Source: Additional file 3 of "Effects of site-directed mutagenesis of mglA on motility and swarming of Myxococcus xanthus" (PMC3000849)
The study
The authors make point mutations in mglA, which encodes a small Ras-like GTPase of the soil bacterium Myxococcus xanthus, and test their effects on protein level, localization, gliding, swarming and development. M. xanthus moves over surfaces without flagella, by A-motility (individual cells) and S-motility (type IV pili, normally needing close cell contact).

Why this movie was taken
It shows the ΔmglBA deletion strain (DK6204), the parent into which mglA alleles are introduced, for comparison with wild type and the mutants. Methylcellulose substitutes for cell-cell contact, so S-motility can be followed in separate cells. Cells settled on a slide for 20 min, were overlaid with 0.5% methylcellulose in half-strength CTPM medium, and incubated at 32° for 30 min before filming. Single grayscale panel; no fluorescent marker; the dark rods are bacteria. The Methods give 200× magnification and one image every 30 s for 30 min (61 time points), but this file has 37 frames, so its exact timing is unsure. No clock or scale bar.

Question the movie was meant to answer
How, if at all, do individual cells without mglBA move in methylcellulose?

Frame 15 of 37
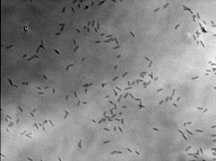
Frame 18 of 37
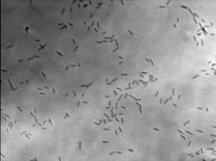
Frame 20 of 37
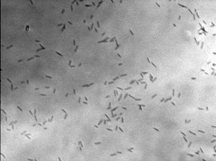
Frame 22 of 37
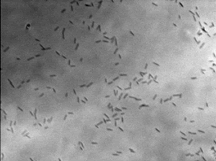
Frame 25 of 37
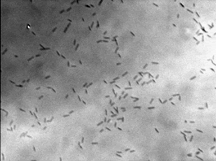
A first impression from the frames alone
A cell travels about three cell lengths to a refractile body and stays against it. The upper rod of the branched contact comes free around frames 15-16, pauses, then closes the gap to the refractile body mostly in small steps in one direction. Its long axis turns to point along this path. By about frames 28-30 one end lies against the body, and it stays there through at least frame 33. The notes recorded only about 1.5 lengths of this movement and missed the destination. They also state that only one rod makes a clear run, so this is a second directed track in a strain thought to lack a stable leading pole. A pilus attached to the body could reel the cell in without MglA, because a fixed external anchor supplies the direction that internal polarity cannot. Capture after biased diffusion, or motion along a strand joined to the body, would look the same. With one cell, a chance encounter is possible.

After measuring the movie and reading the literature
One mutant cell's short run reaches a speck
One bacterium without its polarity proteins moved about two cell lengths in four frames and came to lie beside a bright speck, but with a single arrival the movie cannot tell whether the speck pulled it in or it ran there by chance.

What cannot be decided comes first. There is one approach by one rod to one body. The decisive tests (visible pili, a ΔmglBA pilA strain, many bodies) are not in these files, and my approach test has no power on one event: one injected approach gives P 0.07, two give 0.005.

Cells without MglA and MglB cannot keep a leading end. In methylcellulose they still move slowly and oscillate, according to the source paper. The first reader saw one travel to a refractile body and stay, and proposed that a pilus fixed there could supply direction.

The travel is real. After separating from a crossed pair, the rod pauses and then closes from 17.0 to 5.7 px in frames 22-26, its axis turning from 37 to 3 degrees off the body, with no drift. But it is a quick run and not many small steps, contact is at 26-27, and the rod fades from 31 and is lost by 35, so holding on is not shown. The body also moves and brightens before contact. Runs are not unique: 8 of 285 track fragments pass a strict rule and 26 a loose one. In one of them a rod reaches three other cells and then draws back.

Was it aimed? Evidence points both ways. For aim: from this starting point real tracks turned at random reach the body with probability 0.0016, and with the focal rod removed no other track reaches it in 1,000 trials. Against aim: the rod was picked because it arrived; 8% of random points elsewhere receive an arrival without it; runs do not end nearer to neighbours; and T26N aggregates show no approach and two departures. A strand between rod and body is not established.

I favour an undirected short run that met an object, about 65%, with an anchored pilus at about 20%; the novel claim in full, including the absent polarity as its point, gets 15%. Later work makes short one-way runs unsurprising: 31% of ΔmglA cells carry pili at one pole and retraction is inferred. The run order of the four strains fits pili but does not prove it, because 0 of 64 double-mutant fragments is too few. 

Seen: the path, the contact, other runs. Untested: the motor, the anchor, what the body is. The claim covers this one rod only.

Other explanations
1. A pilus holding the body reels the rod in (about 20%). For: points 1-3 above. Against: no pilus visible, n = 1, two departures and no approach at T26N aggregates, and no general pull of runs to neighbours.
2. Motion along a strand joining rod and body (about 7%). For: a faint bright line in frames 17-22 at the 97th percentile of random lines. Against: the other three intervals are at the 70th, 75th and 89th, four were tried, and the body's halo lies on the same line. Chains of rods in the same direction were not tested.
3. Pull by the body's own movement or local flow (about 4%). Against: neighbours and field stay in place. The body moved away, not towards the rod, before the run.
4. Mistaken identity at 15-16 (about 4%); it would alter the origin but not the run in 22-27.

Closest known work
Nearest: PMC7519303 (opened in passages): 31% of ΔmglA cells have pili at one pole, none at both, and pilT epistasis supports retraction. Same: a residual one-ended pilus engine without MglA. Differs: mglB is present, no approach to an object seen in the passages.
PMC3000849 (opened): same movie, average speed and oscillation only.
PMC3016331 (opened in passages): isolated cells move by pili in methylcellulose, pilA cells do not; polysaccharide triggers retraction. No mgl mutant in the passages.
PMC4731782 (opened in passages): cells tethered by pili stand on end in methylcellulose; a possible, untested identity for the body.
PMC7668184 (opened in passages): MglA activates pili through SgmX; nothing matching found.
Left as new: one filmed approach of a ΔmglBA cell to a body, cause untested.

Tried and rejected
My first draft used the 8.5% chance at this body as its main argument; removing the focal rod takes it to 0 in 1,000, so it is withdrawn as a rate for other cells. Also withdrawn: the statement that the fastest tracks go nowhere in particular (not measured). Strand: one of four intervals high, not accepted. Pull to neighbours: none found. Large dark aggregate of this movie: 1 approach, 0 departures against 0.43 and 0.89 rotated, not significant. Body brightening as contact signal: rejected, it comes earlier and in frames 2-4. Strain order of runs (strict: wild type 21/261, ΔmglBA 8/285, T26N 1/203, aglZ pilA 0/64) fits pili, but about 2 would be expected in 64, so the zero does not prove it, and frame intervals and resolution may differ. Speed in um not given: interval and scale unsure.

